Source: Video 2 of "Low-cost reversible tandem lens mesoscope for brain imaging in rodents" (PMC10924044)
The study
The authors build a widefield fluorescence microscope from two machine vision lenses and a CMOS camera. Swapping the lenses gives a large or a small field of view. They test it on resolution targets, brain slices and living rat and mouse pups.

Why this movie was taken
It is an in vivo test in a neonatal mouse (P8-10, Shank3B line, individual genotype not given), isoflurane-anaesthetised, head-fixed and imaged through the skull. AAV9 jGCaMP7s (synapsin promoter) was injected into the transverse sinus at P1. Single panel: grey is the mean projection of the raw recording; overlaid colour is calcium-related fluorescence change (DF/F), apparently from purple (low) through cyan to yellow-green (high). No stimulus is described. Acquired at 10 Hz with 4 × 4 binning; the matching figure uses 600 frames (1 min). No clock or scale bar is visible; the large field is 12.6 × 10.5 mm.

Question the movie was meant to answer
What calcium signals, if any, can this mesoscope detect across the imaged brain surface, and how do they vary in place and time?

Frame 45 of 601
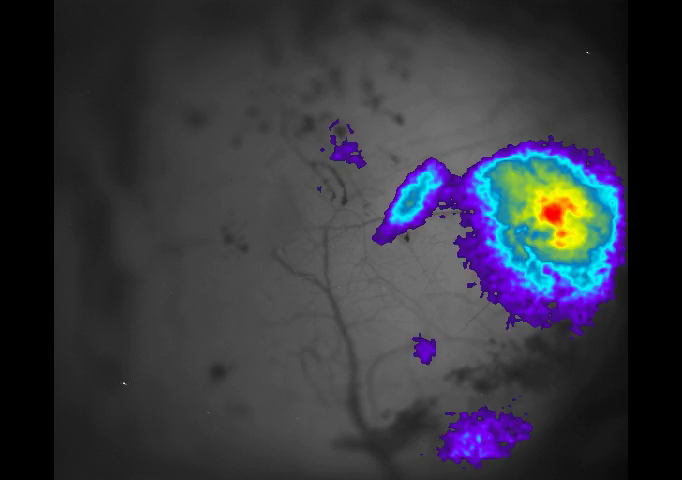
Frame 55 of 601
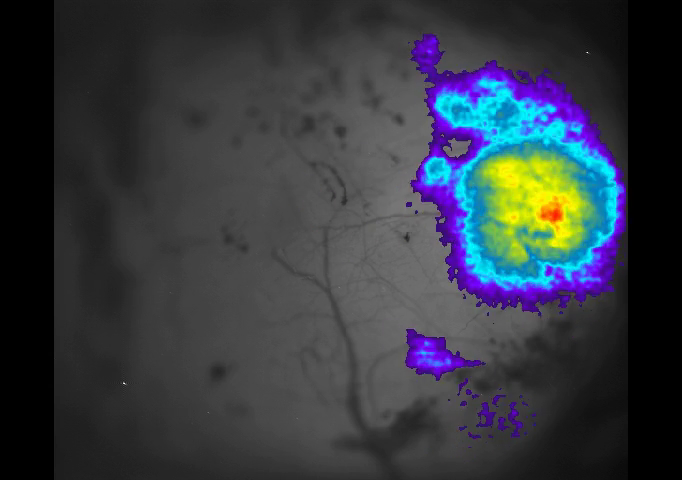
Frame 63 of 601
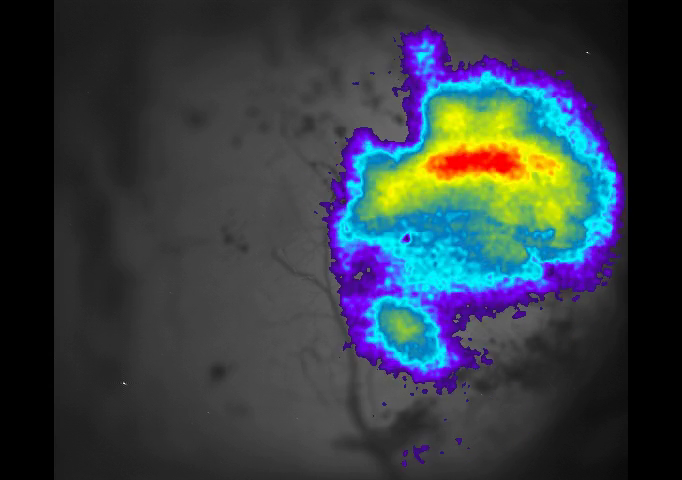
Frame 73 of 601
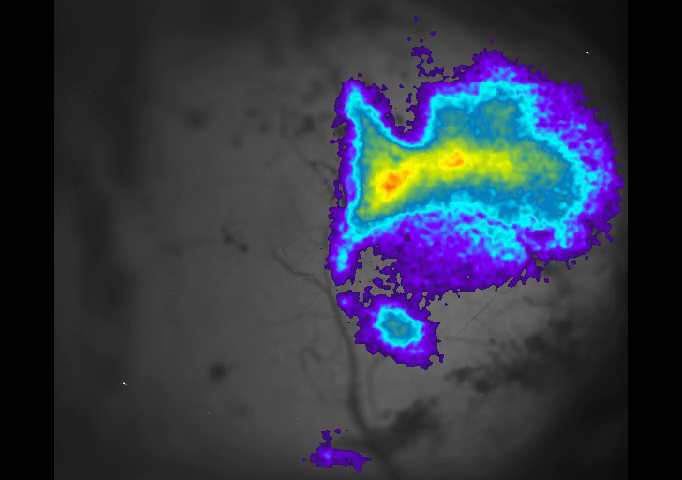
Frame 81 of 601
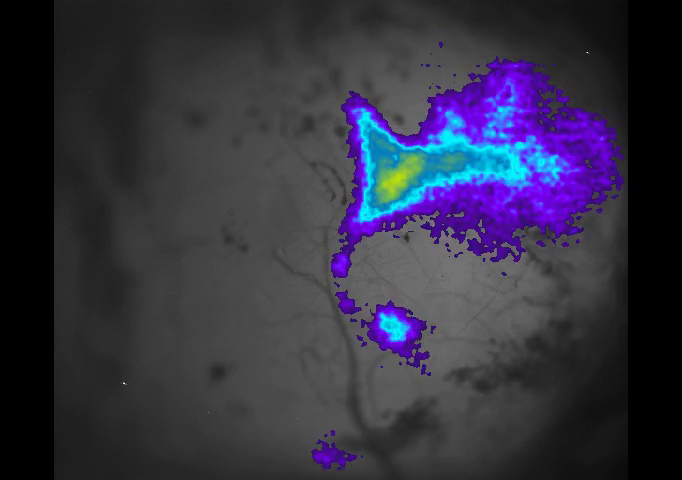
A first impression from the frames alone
The same small sites reappear as paired fixed nodes. Seen: the upper focus and the small patch beyond it are both present at frame 50, and the same two places stand out together again at 83-88 while surrounding cortex falls. The lower-margin patch and the one above it appear together at 44-50 and at close to the same places at 191-193, about 14 s later. The notes treat these as separate events. Inference: activity may be built from a small set of recurring, preferentially paired nodes (topographic thalamic input zones or linked higher areas), with large bursts formed by joining them. Gaps in overlying blood or hot spots of expression could also fix where signal is seen, but would not by themselves make pairs rise together.

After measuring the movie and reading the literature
Some cortical patches recur, but not fixed nodes
In a one-minute recording from one anaesthetised newborn mouse, two neighbouring lower patches were active in the same 4 of 9 episodes but merged in 3 of those 4, the two upper patches shared only 2 of 5, and no fixed set of starting spots was found.

Tests that could not be run come first: there is no atlas registration, stimulus, raw fluorescence or longer session, so the areas involved and the cause of pairing are untested. Everything here is one animal and one minute.

The patches are real. The movie is the small-field recording of Fig. 8, not the large field of Fig. 7; the files appear swapped, so one decoded pixel is about 10 um.

The lower two patches are active in the same 4 of 9 episodes, two of them unused by the reader. The upper two return within about 0.1 mm between frames 47-57 and 83-91, but inside one continuous episode. Across the minute they share only 2 of the 5 episodes in which either is active, and upper peaks move in later episodes.

Are they discrete nodes? The lower two merge in 21 of 35 joint frames, in 3 of 4 episodes; in the first they stay apart. The upper two merge in 38 of 47.

Are they preferentially paired? For the upper pair, no: 97% of equally distant places share episodes at least as well. For the lower pair it is open: 48% of places matched for distance and episode count do as well, falling to 15.5% if the long episode is hand-split. By correlation the pairs rank at the 92nd and 94th percentile for their distance, but they were chosen after viewing, and known bilateral rat pairs rank no higher, so that ranking is not sensitive.

Are there fixed nodes? New patches in separate events do not start near earlier ones (58 starts, 316 v 262 um expected, p=0.95). The test has little power if nodes hold only 20-30% of starts. The same test was positive in the large-field mouse movie, which counts for recurrent sites in neonatal mouse cortex generally, though not in this recording.

Overlying blood suppresses signal in the lower region, but the line between the lower patches is evenly bright, so blood does not explain their gap.

I conclude that the observation holds while 'fixed, preferentially paired nodes' is not supported. Broad domains recruiting neighbouring cortex is the likelier account (about 0.7, inferred). Linked areas remain possible for the lower pair only.

Fig. 8b shows this burst and the passages I read do not analyse pairing. The nearest paper opened, PMC12436497, already describes correlated, topographic spots in spontaneous activity of P10-11 mice.

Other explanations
A. Blood and field edge split one active field into islands (about 0.15 as the reason for the lower gap; more likely as a limit on patch outlines; about 0.03 for the upper pair). For: in the lower region active time tracks local brightness (r=0.63; mean occupancy 0.004 in dark v 0.074 in bright tissue, partly vignetting), and edges follow the blood. Against: the direct L1-L2 line is evenly bright (relative brightness 1.10-1.14) with no dark bar, likewise U1-U2 (1.06-1.12). My first reading gave this rival too much weight.
B. A few fixed, preferentially paired nodes, such as matched points of linked areas or shared thalamic input (about 0.12). For: lower pair 4/4, discrete in the first episode, sites within 0.05-0.2 mm. Against: upper pair 2/5, starts not clustered, merging in 3 of 4 lower episodes.
C. Decay of one burst for the upper pair. For: both sightings lie in one episode. Against a pure tail: both patches rise again at about 81-85.
D. Display artefact or motion. Against: blank stretches are quiet periods, the maps agree with Fig. 8b, and the authors corrected motion.
E. Global co-fluctuation. Removing global active area reduces but does not remove the pair correlations.

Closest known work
Nearest: PMC12436497 (opened in passages): seed-based analysis of spontaneous wide-field calcium activity in P10-11 mice finds retinotopy-like shifts of correlated spots before eye opening. Same: wide-field calcium in mouse pups, separate correlated spots. Differs: areas identified there, none here.
PMC10149680 (review, opened in passages): synchronous spontaneous activity at retinotopically matched places in V1 and higher visual areas. Same: linked sites. Differs: visual origin is not shown here.
PMC10945769 (opened in passages): young ferret, light isoflurane, multi-patch events in millimetre-scale correlated networks, patterns varying between events. Same: multi-patch events under isoflurane. Differs: species; regular spacing was not tested here.
PMC9172289 (title and abstract only): development of whisker S1-S2 transfer. PMC3962269: tried, not in the open collection.
Left as new: only this one animal's unregistered lower pair, 4 shared episodes in one minute.

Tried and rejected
Circular-shift correlation alone: significant for both pairs but ignores distance, so not proof of special pairing. Uniform and occupancy-weighted nulls for starts: no clustering in this movie. The same test was positive in the CF1 mouse movie (median 185 v 239 um, p=0.003), but at 58 starts reached p<0.05 in only 30-47% of draws, so the difference between recordings is weak evidence. Rat bilateral pairs as a positive control: r 0.82-0.95 but only 55th-81st percentile for distance, so the control failed for that ranking test and the ranking is not a sensitive test. Restricting to frames with little active area left 0 joint frames for the lower pair, so could not be judged; upper pair 10 both, 3 and 3 alone. Blood as the cause of the lower gap: downgraded after the line profile came out evenly bright. Episode counts depend on cutting: 9 by blank gaps, 13 after hand-splitting the long one. L1-to-L2 lag of 0.2 s is one sampling step.

